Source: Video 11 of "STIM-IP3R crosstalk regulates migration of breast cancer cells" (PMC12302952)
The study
The authors use human breast cancer cells lacking the endoplasmic reticulum (ER) calcium sensors STIM1, STIM2 or both, and study calcium signals through IP3 receptors (ER calcium release channels) and cell migration.

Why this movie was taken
It is one of a set in which STIM proteins are put back into MDA-MB-231 cells lacking both. These cells express EYFP-STIM1 D76A, a mutant described as constitutively active. They are loaded with a calcium dye (brighter when calcium rises; the caption says Cal-520, the related figure legend Cal-590), EGTA-AM to limit calcium spread, and caged IP3, in low-calcium (70 µM) solution. A 405-nm laser pulse (1 s in the related figure) releases IP3 at 10 s (frame 500). Single grey-scale panel, TIRF microscopy (signal from near the coverslip), 50 frames per second, recorded 10 s before and 60 s after uncaging; many frames in the file may be repeats. Field about 53 by 44 µm, 220 nm per pixel. The inset bar is the grey-level scale (100-250). No printed clock.

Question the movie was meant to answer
Does calcium in these cells change after IP3 is released, and if so when, where and with what spatial pattern?

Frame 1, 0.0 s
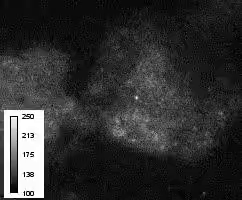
These breast cancer cells store calcium in the ER and release it through IP3 receptors, tetrameric channels that open when IP3 and a little cytosolic calcium bind. In other cells, clustered receptors near the plasma membrane fire together as brief local puffs, and calcium diffusing between clusters can recruit them into a wave. EGTA weakens that coupling, so local events should stay separate. STIM1 normally senses ER calcium through its luminal EF hand and, when the store empties, gates Orai channels. The D76A mutation disrupts that calcium binding, so STIM1 behaves as if the store were depleted; the 70 µM external calcium should limit the resulting entry. Uncaging IP3 will test whether the receptors in these cells can produce calcium signals, and in what pattern.

For now, before uncaging, the cells appear to be at rest: the dye is dim across the adherent base of the broad central cell and its neighbour, near the low end of the scale, with no spreading rise. The mottled, brighter patches along one margin of the central cell probably reflect closer adhesion, uneven dye or some EYFP-STIM1 bleed-through. One tiny bright spot in that cell could be a local calcium event, trapped dye or a detector artefact; only its persistence or disappearance can help tell.

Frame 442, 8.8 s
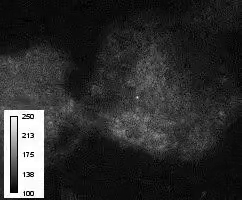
The cells stay at rest through nearly all of the baseline. The dye signal in the central cell and its neighbour neither rises nor spreads; it sinks by about 5%, probably from bleaching. Without released IP3, most IP3 receptors are probably closed, and any ER leak or entry driven by STIM1 D76A is presumably balanced by calcium pumps, with little external calcium to enter. Steadiness cannot show whether this mutant has raised resting calcium above that of other cells. No puff stands out, although small or very brief ones could be missed.

Fine bright points, densest in the central cell's middle and mottled margin, hold their places. In other cells STIM1 D76A forms clusters near the plasma membrane even when stores are full (PMC10758431), so some may be EYFP-STIM1 D76A bleeding into the dye channel, but trapped dye would also look fixed.

The brightest spot also persists and loses about a third of its contrast. Puffs in other cells last tens of milliseconds (PMC6127726), so a bleaching particle or trapped dye fits better. It should not be counted as a response when IP3 is released.

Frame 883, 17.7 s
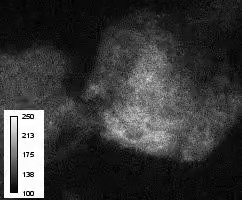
The central cell is now responding: calcium rises broadly across its adherent base, beginning only 1-2 s after IP3 release. Both cells show a tiny step at the pulse, probably optical, but only the central cell goes on. Its dye signal is up about 10% by 12 s, 15-20% by 13 s and 40% by 15 s, and has nearly doubled by 17.7 s. Middle, mottled margin and periphery rise together to within about a second, so no wave sweeps the cell. No puff stands out before or during the climb, which is smooth, although small or very brief puffs could be missed. IP3-bound receptors are probably leaking ER calcium diffusely, faster than pumps and EGTA remove it. Entry through Orai channels gated by STIM1 D76A might contribute despite the low external calcium.

The neighbour does not keep brightening, which argues against a general change in illumination or focus. It may have received less light or caged IP3, or may express little STIM1 D76A.

The fixed bright points gain nothing while the signal around them climbs, so they are not release sites; they are probably EYFP-STIM1 D76A or trapped dye. The brightest spot keeps fading gradually, as a bleaching particle would, and sinks into the rising signal.

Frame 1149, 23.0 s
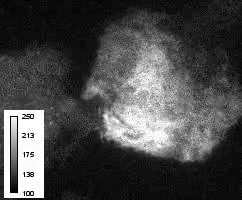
Calcium keeps rising throughout the central cell's base, now about 13 s after IP3 release, with no sign yet of a plateau or recovery. The dye signal climbs steadily. It remains strongest in the middle and along the margin that was already brighter at rest, while the dimmer upper and side regions also rise. That preserved pattern fits a cell-wide calcium increase seen through uneven dye and adhesion better than a wave or a few dominant release sites. Net release probably still exceeds pumping, and EGTA may be losing free capacity as it binds calcium. STIM1 D76A-gated entry could add to the rise, but this movie cannot separate it from ER release. No discrete puff stands out, though sub-second events could be missed or buried in the high signal.

Thin dark streaks near the bright margin become clearer, probably dye-poor structures or lifted membrane rather than low-calcium zones. The neighbour still does not brighten, so the response remains specific to this cell.

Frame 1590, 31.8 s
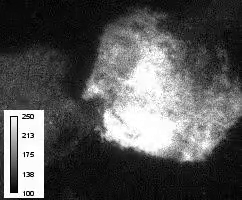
The central cell still accumulates calcium nearly 22 s after IP3 release, with no recovery yet. Its dye signal rises from 23 to 31.8 s without a sudden jump or oscillation. The middle and mottled margin now reach the top of the display scale, so a plateau there could go unseen, but the dimmer outer regions show that the rise is still substantial: they climb from about 3 to 4.5-5 times their resting signal. The expanding saturated areas are probably already-bright regions crossing the display limit, not a travelling wave.

Such a sustained climb is far longer than a single puff. In other cells, IP3 evokes a smooth, diffuse ER release that continues after puffs have ceased (PMC7253181), and that mode would fit here, perhaps with entry driven by STIM1 D76A; pumps evidently have not caught up. The cell's outline and dark streak stay in place, so closer contact with the coverslip is a less likely cause. No separate puff is evident, though saturation could now hide one. The neighbour remains unresponsive.

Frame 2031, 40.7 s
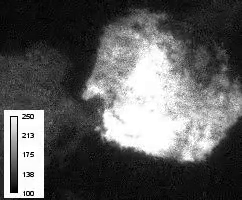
The central cell keeps its calcium high about 31 s after IP3 release and is still gaining, more slowly than before. The gain is cell-wide: the dimmer outer regions climb by about another sixth, to 5-6 times their resting signal, while in the middle the area at the top of the display scale widens until it nearly joins the saturated margin, and even the dark streak there partly fills in. Supply therefore still exceeds removal across the readable part of the cell, but by a shrinking amount. In the saturated zones, neither a continued rise nor a plateau can be read, so the widening is no evidence of extra release there.

The slowing could mean that the ER store is running down, that pumps are working harder as calcium rises, or that the dye is approaching saturation. Persistence this long suggests that IP3 remains available, that removal is slow, or that STIM1 D76A-gated entry supports the signal; the movie cannot choose among these. No discrete puff or travelling wave is evident in the unsaturated areas, and the neighbour still does not respond.

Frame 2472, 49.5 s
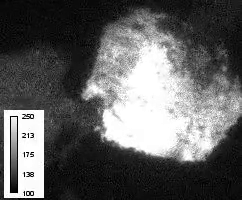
The central cell's calcium reaches its peak almost 40 s after IP3 release. The rise has slowed further but continues through most of this interval: the outer regions gain about 7% and flatten at roughly 47-50 s, near 5.5-6 times their resting signal, and the middle and mottled margin merge into one nearly continuous area at the top of the display scale. The outer regions lie well below the display limit, so their levelling is not clipping, although the dye itself may be nearing saturation. The saturated zones could have peaked earlier or later.

At the peak, calcium supply just matches removal by pumps and buffers. Probably IP3 receptors keep leaking while SERCA pumps recycle calcium, and STIM1 D76A-gated entry may replace what the cell exports. A peak this late suggests a slow release that pumps overtake only gradually, rather than a brief burst. The cell shows no oscillation, wave or separable puff, and its neighbour still does not respond.

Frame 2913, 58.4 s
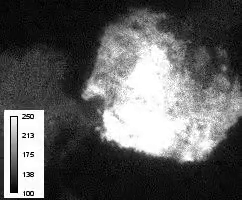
The central cell has just passed its calcium peak and is beginning a slow decline, about 48 s after IP3 release. The dye signal in the unsaturated outer regions falls by about 5% from its maximum, and the joined area at the top of the display scale stops spreading and shrinks by about a tenth, with more ragged edges by 58.4 s. The neighbour holds nearly steady over the same seconds, so bleaching or a change of focus is unlikely to explain all of the fall.

Removal by pumps therefore now slightly exceeds supply, at least where the signal is readable. Which supply keeps the level so high remains open: continued leak through IP3 receptors with SERCA recycling, entry gated by STIM1 D76A, or both. Slow unloading of calcium from EGTA and the dye could also delay the fall. No oscillation, wave or separable puff appears, and the neighbour shows no response, so the elevation still belongs to this one cell.

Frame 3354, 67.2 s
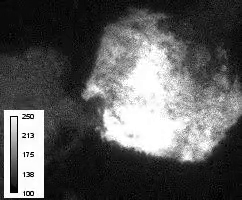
The central cell keeps lowering its calcium very slowly, about 57 s after IP3 release. The unsaturated outer regions lose another 6-8% between 58.4 and 67.2 s, and the area at the top of the display scale shrinks by nearly a fifth: its edges fray, the join between the middle and the mottled margin thins, and small dark spots become clearer within that margin. Most of the rise remains.

The neighbour dims by only about 2% in the same interval, so bleaching alone does not readily account for the fall, though bleaching may differ in the brighter, calcium-bound dye. Removal by pumps probably now exceeds supply as IP3 is broken down, the ER store empties or receptors close. Calcium unloading from EGTA, or entry gated by STIM1 D76A, could slow the fall. No separable puff or wave appears during the decline, and the neighbour stays unresponsive. How much STIM1 D76A contributes cannot be read from this cell alone.

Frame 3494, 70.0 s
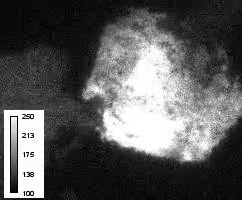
The central cell ends the recording with its calcium still high, a full 60 s after IP3 release. Over these last 2.8 s the change is close to flicker: the saturated middle frays a little more and the outer regions are nearly level. Since the peak near 49 s they have lost only about 11-13%, against about 4% in the neighbour, so the decline is probably real but very slow.

Calcium removal is therefore at most slightly ahead of supply. Lingering IP3, calcium unloading from EGTA, or entry gated by STIM1 D76A could each delay recovery.

For the movie's question, IP3 release is followed within 1-2 s by a smooth, sustained, cell-wide rise that takes almost 40 s to peak, without a detectable puff or wave. The neighbour never responds. In the set's movie of cells lacking both STIM proteins, local puffs appear but no cell-wide rise, so STIM1 D76A may promote diffuse release or entry. One cell per condition, without a test free of external calcium, cannot prove that or separate the two sources.

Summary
Released IP3 opens IP3 receptors in the ER, while pumps, EGTA and any calcium entry through Orai channels gated by STIM1 D76A shape the cytosolic signal. The central cell and its neighbour rest without a visible rise for the first 10 s. After uncaging, the central cell begins to rise within 1-2 s, is up 15-20% by 13 s and has nearly doubled by 17.7 s, in step across its whole base. It keeps climbing, ever more slowly, to a peak at about 47-50 s, when its unsaturated outer regions reach 5.5-6 times their resting signal. It then declines slowly, losing about 11-13% by 70 s. The neighbour shows no rise beyond a tiny step at the pulse. Calcium supply probably outpaced removal for almost 40 s, then fell just behind. Lingering IP3, slow calcium unloading from EGTA, or entry could each have prolonged the signal. Saturation of the brightest regions hides their true peak.

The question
Yes for when and where; not for the source. The central cell shows a smooth, cell-wide rise that starts 1-2 s after uncaging, peaks almost 40 s after it and lasts to the end, as the frames at 0.0, 17.7, 40.7, 49.5 and 70.0 s show. All readable regions reach a given fractional rise within about a second of each other, so there is no wave. No puff is detected, although events stand out readily in the companion movies; small, very brief or saturated puffs could still be missed. Companion movies give a comparison: wild-type cells and cells lacking both STIM proteins show local puffs but no large cell-wide rise, whereas cells given back STIM1 or STIM2 show local events and then a cell-wide rise that peaks sooner. STIM1 D76A thus goes with diffuse release or entry rather than puffs, but one movie per condition cannot prove this, and without a test in calcium-free medium ER release and entry cannot be separated.

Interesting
The rise comes without detectable puffs. In other cells, partly emptying the ER suppresses puffs but spares diffuse release (PMC7253181). An active STIM1 in low external calcium might leave the store partly depleted, or its entry might feed the rise; both are guesses. Measuring ER calcium, and blocking IP3 receptors or Orai, would separate them.

The neighbour never responds. I am confident of the missing rise, but not its cause: less caged IP3 or light, an emptier store, or little STIM1 D76A, since cells lacking STIMs show no cell-wide rise. Imaging EYFP before uncaging would test the last. It dims only about 4% after 49 s, so the central cell's larger decline is probably not bleaching alone.

Fixed bright points in the central cell do not brighten as calcium rises. They may be EYFP-STIM1 D76A clusters near the plasma membrane, with moderate confidence; an EYFP image of the same field would tell. The thin dark streaks near the bright margin also stay put and are probably lifted membrane or dye-excluding organelles, with low confidence.

